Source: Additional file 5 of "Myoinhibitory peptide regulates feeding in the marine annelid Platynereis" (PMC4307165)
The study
The authors ask whether a neuropeptide, myoinhibitory peptide (MIP), has any role in feeding and gut activity after the non-feeding swimming larva settles on the bottom. They map where MIP is made, and add synthetic peptide or knock MIP down.

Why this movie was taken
It is part of the basic description of the digestive system in young postlarvae. It shows one animal 6 days after fertilization, in dorsal view with the head to the right. No peptide or knockdown is mentioned for it. The fertilized egg was injected with RNA for the calcium sensor GCaMP6 (green, brighter when calcium rises). Grey is the transmitted-light (DIC) image. Both were taken on a confocal microscope with a 488 nm laser and are overlaid in a single panel. Yellow arrowheads mark the sphincter muscle at the boundary between foregut (head side) and midgut. There are 361 frames; frame interval and scale are not given.

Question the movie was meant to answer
What movement and calcium activity, if any, can be seen in the digestive system, including at the arrowheads, and how does it vary over time?

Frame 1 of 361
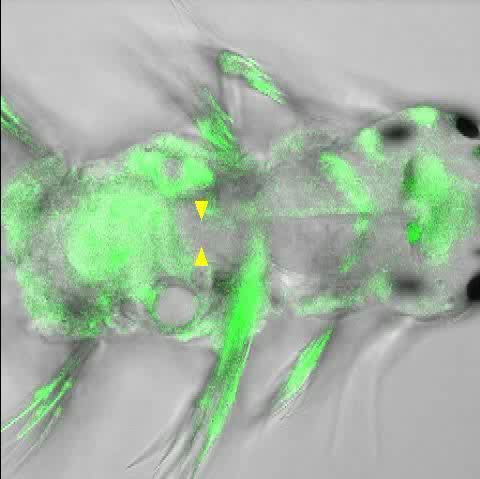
This is the gut of a three-segmented *Platynereis* postlarva, an animal changing from living on maternal yolk to feeding. The foregut, with its developing muscular pharynx, lies behind the head and meets the midgut at a sphincter. The midgut descends from the large yolky macromeres, and the clear round inclusions flanking its front end are probably their remaining lipid droplets. In gut muscle generally, a rise in cytosolic calcium triggers contraction; sphincters gate passage, while coordinated waves along the wall mix or propel contents. Descendants of the injected egg inherit GCaMP6, so calcium can be followed alongside tissue movement to ask whether this untreated gut is active, and with what rhythm.

At this instant the sphincter shows no obvious calcium elevation: the tissue between the arrowheads is almost without signal. The midgut is broadly bright, but one frame cannot separate raised calcium from abundant sensor or yolk autofluorescence, so this is only a baseline. The foregut is mostly dim, with a thin midline line that may be its closed lumen. Oblique bands behind the head and at the parapodial bases are probably body-wall and parapodial muscles, and the signal between the eyes fits brain tissue; the chaetae may simply autofluoresce. Whether anything is contracting must come from later frames.

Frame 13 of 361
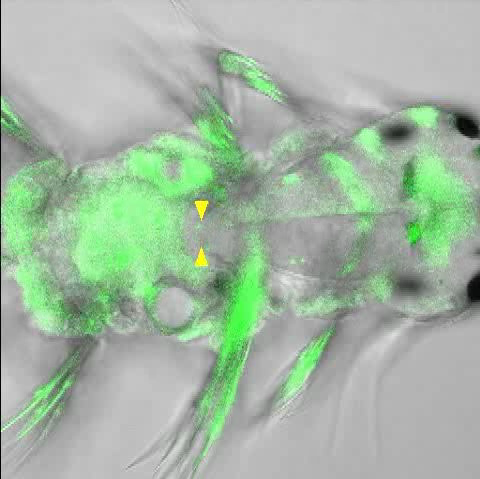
The sphincter has fired a brief calcium transient, so the quiet state in the first frame was the trough of an active tissue. GCaMP6 rises at frame 4 in two small spots between the arrowheads, stays high to about frame 11 and has almost faded by 13. The spots probably belong to circular muscle cut in optical section on the two sides of the lumen, since a ring would show as a pair. Contraction is the likely consequence, but narrowing of the passage is not clearly resolved.

At frame 10, while the sphincter is still active, small spots switch on well ahead of it in both sides of the foregut, and they are bright by 13. They appear in place, with nothing seen travelling through the tissue in between, so a separately timed muscle level, perhaps under shared nervous drive, explains them at least as well as a wave running headward.

Meanwhile the midgut mass shifts toward the sphincter, its rear edge starts to move headward, and signal strengthens along the posterior flanks. The midgut wall may be squeezing its contents forward, but tissue moving through the focal plane could add to both changes, so its brightness is weaker calcium evidence than the sphincter's on-off spots.

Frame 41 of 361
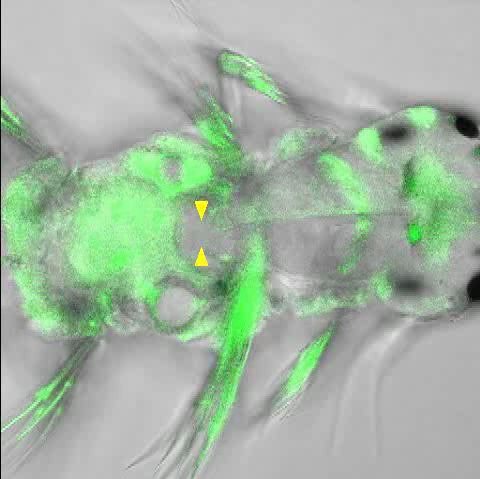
The sphincter has fired a second time, so the gut is repeating a cycle. After the first transient, the foregut spots stay bright to about frame 20 and fade by about 25, while the sphincter remains dark. GCaMP6 then returns between the arrowheads at frame 28 as a short oblique line, persists to about 36 and is gone by 38. The two onsets lie 24 frames apart, though two events do not yet establish regularity.

At 40–41, after the sphincter has gone dark, small spots appear in the foregut tissue about one passage width ahead of it. They could be activity that has jumped headward, or the start of a new event in the last part of the foregut; two frames cannot show which.

The rear of the midgut mass draws headward by about frame 16, slips back by 28 and draws in again around 33, so the posterior wall probably squeezes twice. Then, at 39–41, the front of the mass pulls back abruptly from the foregut. The second squeeze overlaps the second firing and the first comes just after the first firing, which suggests loose coupling, with either tissue driving the other. The midgut's sustained brightness still says little about calcium.

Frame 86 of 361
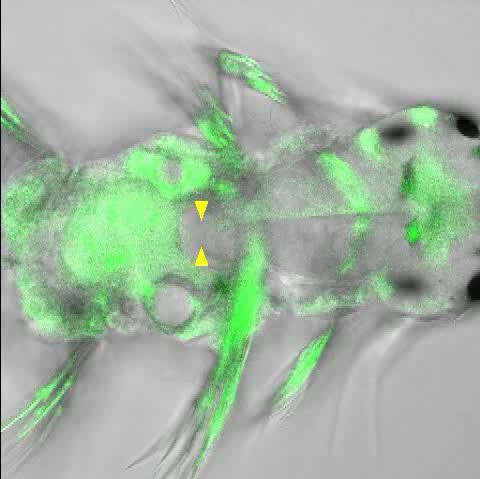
Activity passes tailward from the last part of the foregut into the sphincter, and the gut then rests. The spots ahead of the sphincter at 41 move back toward it over two or three frames, dim, and are followed at 49 by a thin transverse GCaMP6 line between the arrowheads, displaced slightly toward the midgut. The order fits a swallow-like sequence of circular muscle, although backward movement of an active ring could contribute.

The midgut deforms with it. From about 41 the lateral tissue and larger lipid droplet move headward around the foregut's end while the central yolky mass stays drawn back, and this reverses mainly between 50 and 60. The end of the foregut may be pushing into the midgut, or wall muscle may be pulling the flanks forward.

The transverse line separates into two spots that draw apart before vanishing at about 58. A ring closed at first and reopening as calcium falls would look like this.

Farther forward, a foregut patch lights on one side only from 45 to about 57, starting before the sphincter does. The sphincter is then dark through 86, so its activity looks intermittent rather than clock-like; its muscle or nerve supply probably generates bouts separated by rests.

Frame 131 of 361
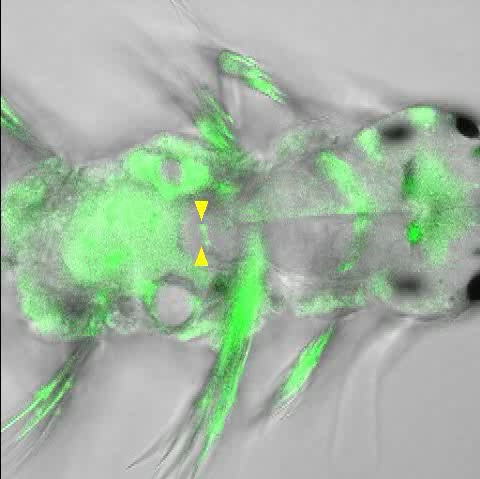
The sphincter has ended its rest and fired at least twice more, while the rest of the gut stays nearly still. GCaMP6 returns at frame 101, first on one side of the passage, and by 103 forms a bright pair of spots, one on each side; these fade by about 108. The sphincter is then dark until 131, when a thin, broken transverse line appears. The pair and the line probably show the same ring more open and more closed, or cut at slightly different depths.

The onsets lie 30 frames apart and follow a rest of more than 40 frames, which supports intermittent rather than clock-like activity.

The midgut and its lipid droplets barely move through the first firing, and no spots appear in the foregut before or after it. The sphincter can therefore be active locally, without an obvious midgut movement or foregut involvement. A local pacemaker or its own nerve supply could drive it. In two-month-old *Platynereis*, gut peristalsis continues when transmitter release is blocked (PMC5167519), so muscle-generated rhythm is plausible, though that was not tested at this sphincter or age.

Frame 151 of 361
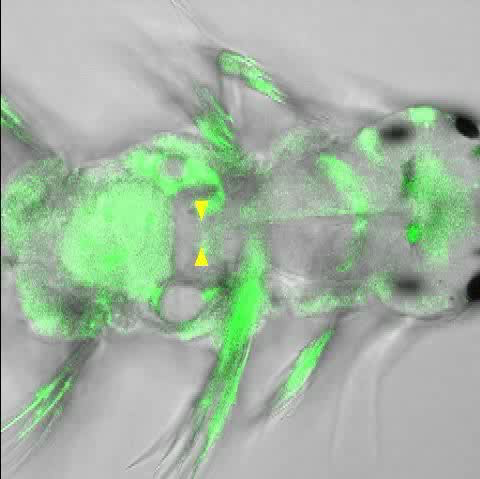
The sphincter's firing ends and a tailward sequence starts again in the foregut just ahead of it. GCaMP6 stays high in the broken line between the arrowheads through 135 and is nearly gone by 138, when spots appear on both sides about one passage width ahead. They hold there to 140, then move back toward the sphincter at 141–143 before dimming. At 150 a head-side patch reappears and at 151 the signal lies close to the arrowheads, again moving tailward. As at 41–49, activity in the last foregut muscle seems to run toward the sphincter, as in swallowing. In *Platynereis* the posterior foregut has smooth visceral muscle and the anterior foregut striated muscle (PMC5167519), so the two parts need not act as one.

The front of the midgut deforms over the same period, from about 136. Its lateral tissue and the larger lipid droplet move headward, while the central yolky mass draws back and flattens, widening the clear zone behind the sphincter. The repeat of this pairing suggests that one process produces both. The foregut's end may be pushed into the midgut, or midgut wall muscle may pull the flanks around it. The bright lateral strip moves into place as tissue, so it is not good evidence of a calcium rise.

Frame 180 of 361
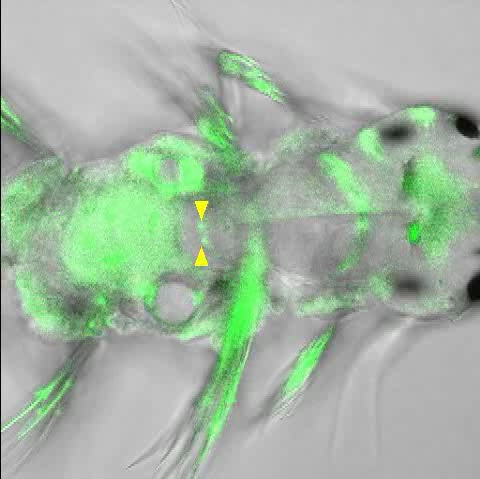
The sphincter has entered a busier bout, with three rises in calcium, while the midgut's deformation peaks and then reverses. From 153 to 157 a bracket-shaped GCaMP6 line crosses the passage, displaced toward the midgut. Signal also flickers just ahead of it at 152, 156–157 and 159–160, so the end of the foregut and the ring are active almost together before both go dark at about 162. A widely separated pair of spots follows from 164 to about 173, then a beaded line from 177 to 183. The onsets are only 11–13 frames apart, so firing rate varies. Pair and line probably show the same circular muscle more open and more closed, or cut at different depths; the line of 177 again separates into two spots as it fades.

The lateral midgut tissue withdraws from around the foregut's end, mainly between 161 and 176, as the central yolky mass moves back toward the sphincter and the clear zone narrows. The fading spots of 173–176 shift slightly headward with this recoil, so tissue movement explains that shift better than spread of activity. This slow recovery spans several firings, so midgut shape does not follow each sphincter pulse.

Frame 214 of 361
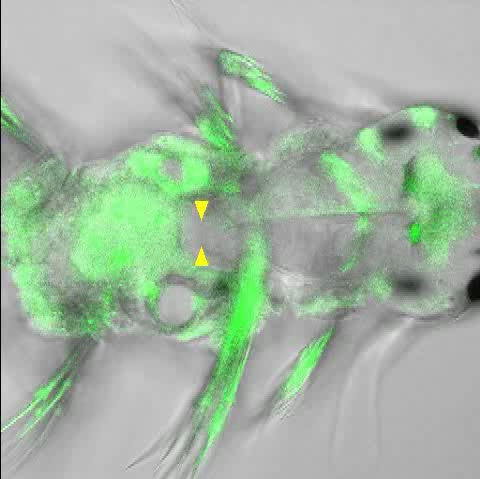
The foregut activates between two sphincter firings, this time leading the next one. The beaded GCaMP6 line of 180 separates into two spots and is gone by about 185. At 190–191 spots switch on well ahead of the sphincter, a patch on one side of the foregut and a close pair on the other, and stay bright to about 199 before fading by 204. They do not advance, so a single level of pharyngeal wall muscle has probably been active for about ten frames.

The sphincter fires again at 199 as a clear pair of spots, just as the foregut begins to fade, and is dark by 208. The foregut therefore starts about eight frames earlier. Its first episode began while the sphincter was already active, so the two have no fixed order and are probably only loosely coordinated. The firing comes 22 frames after the one at 177, so the busy bout has slowed.

The midgut stays nearly still until its rear margin begins to move headward at about 212–214 and the posterior flanks brighten, while its front edge hardly moves. The posterior wall may be starting to squeeze, though moving tissue could explain the brightening.

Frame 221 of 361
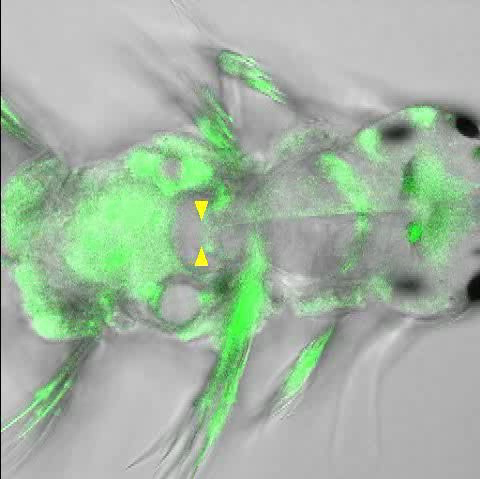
A new tailward sequence approaches the sphincter as the midgut deforms again. GCaMP6 is absent through 217. At 218 a spot appears about one passage width ahead on one side, and by 220–221 the signal lies just ahead of the arrowheads, much brighter on that side. The last foregut muscle is probably activated progressively toward the sphincter, as at 41–43 and 138–143, with the ring unevenly active or cut obliquely. This begins about 19 frames after the firing at 199.

The rear edge of the yolky mass, which had been drawing headward, reaches its limit at about 217 and lets go. From 218 the front also draws back, opening the clear zone behind the sphincter, while the lateral tissue and larger lipid droplet edge headward. The foregut signal and the front deformation begin almost together for a third time, which makes a shared cause or mechanical link more likely, although the frames do not show which leads.

The posterior squeeze just before it may also have helped trigger the event, but an earlier deformation after 136 had no such clear squeeze. The flanks' brightness may still reflect tissue moving into focus.

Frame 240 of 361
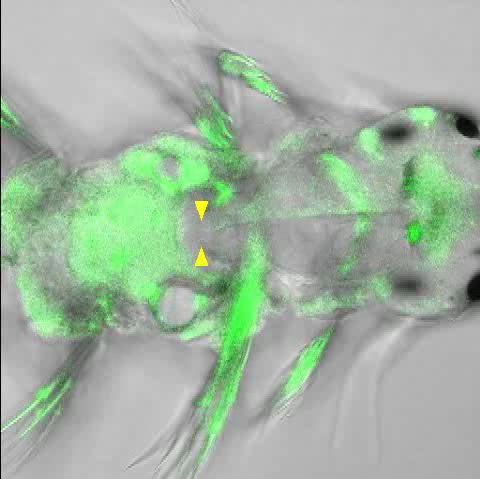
The tailward sequence reaches the sphincter, which fires, and the midgut then relaxes. The spots just ahead of the arrowheads at 221 dim, and at 224 a thin transverse GCaMP6 line appears slightly on their midgut side. It persists through 228, separates into two spots and is almost gone by 232. Activation has probably passed from the last foregut muscle into the sphincter, as in a swallow; an active ring being drawn backward would look similar. The lines at 49 and 153 were also displaced toward the midgut after a head-side signal, so this is a recurring pattern. The separation of the spots suggests the ring reopening as calcium falls. The more anterior foregut level stays dark, so it is not needed for the sequence.

The midgut deformation peaks at about 225–226. The central yolky mass then moves back toward the sphincter, quickly at first and more gradually to 240, and the clear zone narrows as the lateral tissue withdraws. Much of this recoil proceeds with the sphincter dark, consistent with passive relaxation of the gut wall.

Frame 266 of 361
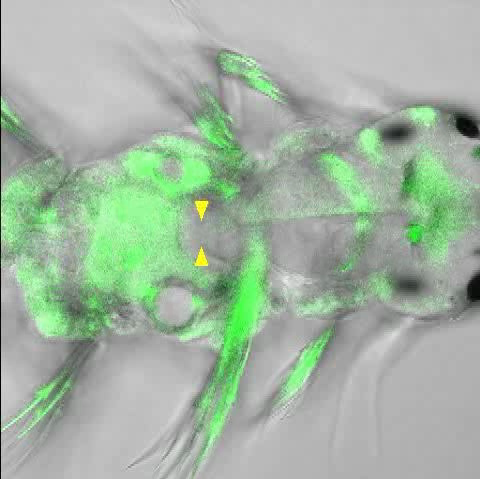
The sphincter fires once more on its own, and the rear of the midgut begins to tighten only after it has gone quiet. GCaMP6 forms a thin, beaded line level with the arrowheads by 244, persists through 253 and is gone by 257. This comes roughly 20 frames after the last firing, within the same irregular range. No foregut spots follow, and the yolky mass hardly moves while the sphincter is active, so this looks like another local activation.

From 262 to 266 the rear edge of the yolky mass shifts headward while its front stays nearly in place, shortening the mass along the gut. The posterior wall is probably squeezing inward, as the smaller rear shift at 214 hinted. Small bright patches appear behind the mass at 266; they could be calcium rises in posterior gut muscle, but tissue is moving there, so it may simply be entering the focal plane. With the sphincter dark, the midgut evidently can move without a concurrent sphincter firing.

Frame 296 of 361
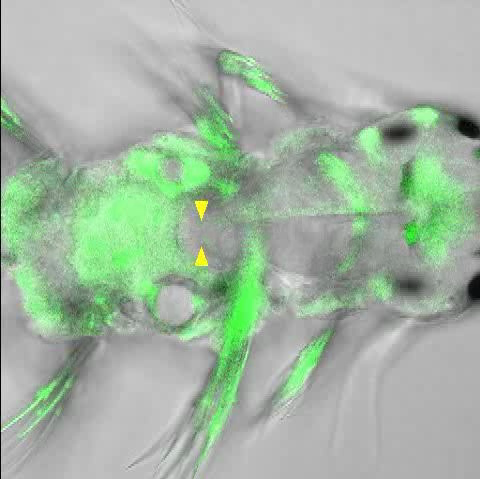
The posterior midgut relaxes while the sphincter rests and then fires briefly, without involving its neighbours. The rear edge of the yolky mass, which had drawn headward by 266, falls back quickly to about 271, holds until about 287, then eases farther back through 296 while its front hardly moves. Slow recoil after a short squeeze fits a wall muscle letting go, perhaps with some tone held in between.

The bright patches behind the mass are largely gone by 268, as the squeeze starts to release. That timing suits a brief GCaMP6 rise in posterior gut muscle, although tissue entering and leaving the focal plane with the movement fits equally well.

The sphincter shows no clear signal until 283, then a bright line that becomes a pair of spots by 286 and dwindles to a trace by 291. Its onset comes 39 frames after the last one, so the rhythm has slowed. No foregut spots precede or follow, and the midgut recovers undisturbed, strengthening the case that the sphincter can act locally.

At 294–296 the signal between the eyes brightens by more than a tenth with little change of shape. This is probably a calcium rise in the brain, beyond the gut.

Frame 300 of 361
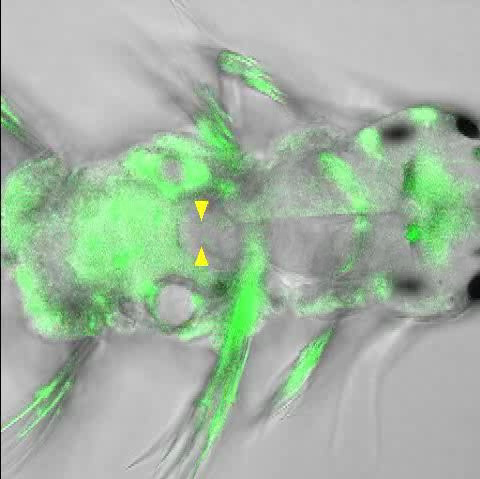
The sphincter is resting, and the gut around it stays relaxed. GCaMP6 shows no new rise between the arrowheads in any of the five consecutive frames from 296 to 300, so this short stretch is a real pause and does not hide a brief transient. No paired spots appear in the foregut either, so the firing of 283–288 still has no detectable follow-up on the head side.

The front of the yolky midgut mass and both lipid droplets hold their places. Any further tailward settling of the rear edge is very slight, which suggests that recoil from the posterior squeeze is nearly complete.

The brain signal stays at the raised level it reached at 296, while the oblique band behind the head keeps its usual brightness. The nervous system may have become more active while the gut is quiet, though a slight shift of head tissue could contribute. The steady band contrasts with the sphincter's on-off signal and fits resting sensor fluorescence better than repeated calcium transients.

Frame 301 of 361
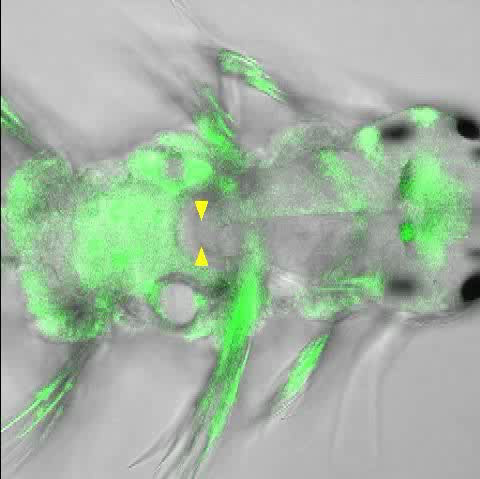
The animal itself begins to twitch: its body shortens within a single frame while the sphincter stays dark. The head, with its eyes and brain signal, draws tailward, most strongly on one side, as the rear trunk moves headward, so both ends close on the middle. Thin lengthwise fibres appear at the same moment just behind the eye on the side that moves most. They are probably longitudinal body-wall muscle firing, with GCaMP6 reporting the calcium rise behind the contraction, although the jerk may also have carried fibres into the focal plane.

The brain signal, already raised since 296, brightens further. Neural activity building up to a body-wall contraction would fit, though movement of the head contributes to the latest step. The oblique band behind the head turns dim and diffuse, which a shift out of focus explains at least as well as falling calcium.

The yolky mass and lipid droplets move slightly headward, probably carried by the body wall. This movement is much more abrupt than the slow midgut deformations and is not good evidence of gut contraction. No foregut spots accompany it, so body-wall activity does not immediately trigger the sphincter.

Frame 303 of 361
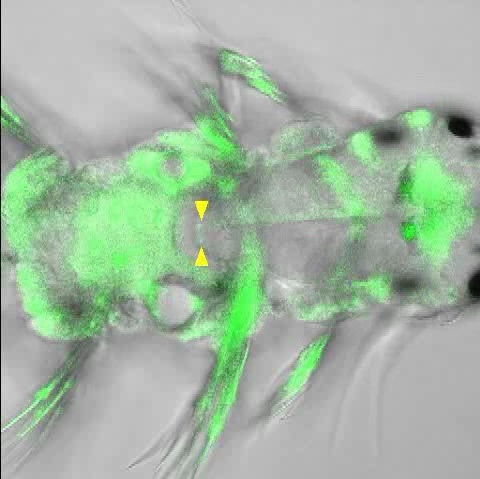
The body-wall contraction switches sides, bending the head, while the sphincter probably begins another firing. The lengthwise fibres behind the first eye are still strong at 302, when that eye reaches its farthest tailward position. By 303 they are weaker, that eye has sprung most of the way back, and a thin lengthwise fibre appears on the opposite side, where the eyes are now drawn tailward. This fits longitudinal muscle relaxing on one side and shortening on the other, and strengthens the muscle reading of both fibres, though movement through focus may contribute. The oblique band behind the head sharpens again, favouring a focus shift over a calcium fall at 301.

The brain signal keeps brightening, and so does the tissue behind the midgut, so activity around the twitch probably extends beyond the two muscle bands.

GCaMP6 rises faintly between the arrowheads at 303, about 20 frames after the last onset. Coming two frames after the twitch starts, it could be a delayed response, but that interval is ordinary for this sphincter, so coincidence is as likely. The slight tailward slip of the lipid droplets is probably passive.

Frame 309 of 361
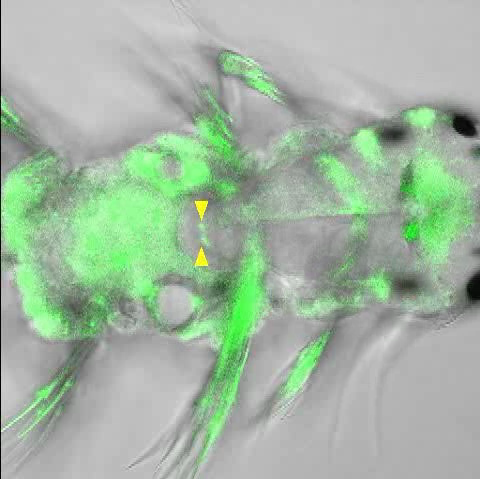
The sphincter is now firing fully, which confirms that the faint rise at 303 was the start of a calcium transient. GCaMP6 builds over several frames into a thin, beaded, slightly oblique line between the arrowheads, visible by 304–305 and still bright at 309. This gradual build-up, slower than at most earlier firings, probably reflects calcium rising in more of the circular fibres, though a tilt of the ring into the focal plane could add to it. No foregut spots have appeared.

Meanwhile, the body-wall twitch is ending. The lengthwise fibre that appeared at 303 loses definition within two or three frames, as the eyes on that side ease back headward and the head straightens. Fading signal together with lengthening tissue fits longitudinal muscle relaxing, though movement out of focus may contribute.

The brain signal and the tissue behind the midgut peak at about 305–307, after the fastest movement is over, and then decline. A lasting calcium rise in these tissues is therefore more likely than movement alone.

The midgut front and lipid droplets hardly move while the sphincter brightens. The sphincter gains activity as the body wall relaxes, so ongoing shortening is unlikely to explain its signal; a delayed trigger from the twitch, or from the nervous activity around it, remains possible.

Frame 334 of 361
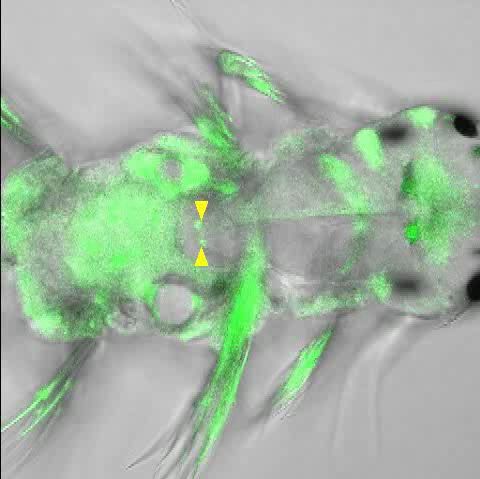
The sphincter ends one long activation and begins another almost at once, so its rest has become very short. The calcium transient that began at 303 is the longest so far: GCaMP6 remains as a thin line or close spots between the arrowheads through about 321, nearly 20 frames, against roughly 6–11 in most earlier firings. It is very weak at 323, jumps up again at 324 and is still strong at 334, mainly as a pair of spots on the two sides of the passage. The onsets lie 21 frames apart, within the usual range, so the main change is longer activity in each cycle. Calcium is probably being released or cleared over a longer period, though circular fibres firing slightly out of step could also prolong the signal.

No foregut spots accompany either firing, and the yolky mass and lipid droplets hardly move. This again fits local sphincter activation without an obvious midgut push.

The signals in the brain and in the tissue behind the midgut fall back by about 315–320, then brighten briefly again near 323–328 as the second firing starts, without a new twitch. Shared nervous input is possible, but one coincidence is weak evidence.

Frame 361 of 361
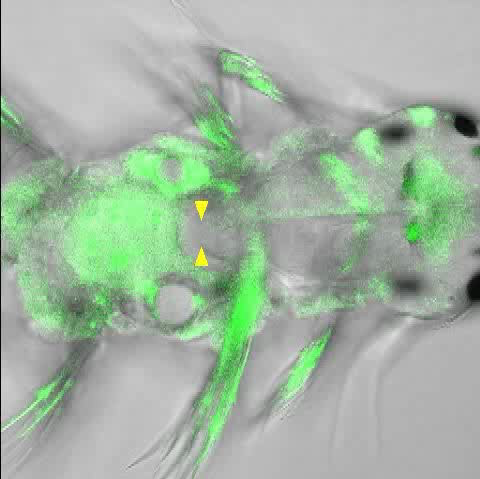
The sphincter ends its latest firing, a last tailward sequence approaches it, and the gut falls silent as the movie closes. The GCaMP6 pair between the arrowheads fades at 335–337. As it goes, spots appear about one passage width ahead at 337–338, strongest on one side. They move back toward the sphincter and join into a faint beaded line just ahead of it at 342–344; by 346 the line is gone. The last foregut muscle has probably been activated progressively tailward again, but this time no transverse line follows at the sphincter itself, so the sequence can stop short.

A small midgut deformation accompanies it: the front of the yolky mass draws back and the lateral tissue edges headward at about 340–344, then both recover by about 350. This repeats, more weakly, the pairing seen from 41, 136 and 218.

No clear signal appears between the arrowheads from 347 to 361, so the sphincter is resting. The posterior flanks dim slightly, consistent with relaxed gut wall or a small focus shift.

Overall, this untreated gut is spontaneously active: the sphincter produces repeated, irregular calcium transients, many of them local, while from time to time activity in the last part of the foregut runs tailward toward it as the front of the midgut deforms.

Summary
The postlarval gut works as a yolk-filled midgut separated from the muscular foregut by a sphincter, and in this untreated animal it is spontaneously active. Sphincter tissue, probably circular muscle, fires fourteen GCaMP6 transients, each appearing as paired spots or a thin transverse line and then vanishing. They begin at about frames 4, 28, 49, 101, 131, 153, 164, 177, 199, 224, 244, 283, 303 and 324. Onsets lie 11–52 frames apart, most often 20–25, with a busy bout at 153–183 and rests at 58–100 and from 346. Most last about 6–11 frames, the one at 303 nearly 20.

Four times (40–43, 137–143, 218–222, 337–343) spots appear just ahead of the sphincter and move tailward toward it, with more flickering at 150–160. Each time the front of the midgut draws back and its flanks move headward, recovering more slowly. After the first three episodes the sphincter fires slightly displaced toward the midgut. A more anterior foregut level lights at 10–25, 45–57 (one side) and 191–204, with no fixed order relative to the sphincter. The rear of the midgut shortens near 16, 33, 217 and 266. A body-wall twitch at 301–309 moves the animal; the brain signal rises a few frames before it.

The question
The movie answers much of it. It clearly shows recurrent calcium activity at the sphincter: no signal at frame 1, a bright pair at 103, a broken line at 131, and no signal at 240, 301 or 361. This activity is intermittent and varies in timing, duration and pattern. It also shows tailward sequences just ahead of the sphincter and slower midgut deformations. The lines often separate into two spots as they fade, which suggests a closed ring reopening, but closure and passage of contents are not directly resolved. Whether the midgut has calcium transients remains open, because its steady brightness may include yolk autofluorescence and tissue moves through the focal plane. True rates are unknown because the frame interval is not given, and this is one animal.

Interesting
1. Many sphincter firings are local, while others follow a tailward sequence in the last foregut muscle. The sphincter may have its own pacemaker that swallow-like input can also trigger. In *Platynereis* the posterior foregut and midgut have smooth muscle and the anterior foregut striated muscle, and peristalsis in two-month-old juveniles persists when transmitter release is blocked but needs gap junctions (PMC5167519). Confidence is moderate for the tailward order, low for the pacemaker, because an active ring moved backward would look similar. Faster volumetric imaging, with transmitter release or gap junctions blocked in turn, would test this.

2. The midgut front deforms together with the tailward sequences, whereas its rear also shortens with the sphincter dark (262–266). Another movie of this study, of a 6.5-day animal, shows a midgut constriction travelling from the rear toward the head, so the rear squeezes here may be incomplete versions of such waves. Confidence is moderate for two kinds of movement, low for their cause. Muscle-restricted GCaMP with a calcium-insensitive reference marker would separate calcium from motion.

3. The brain signal rises at 294–296, the body wall twitches at 301, and an unusually long sphincter activation begins at 303. Shared neural input or stretch could prolong it, but the onset comes at an ordinary interval, so coincidence is possible; confidence is low. Evoking twitches by touch, and comparing sphincter latency and duration with unstimulated periods, would test this.

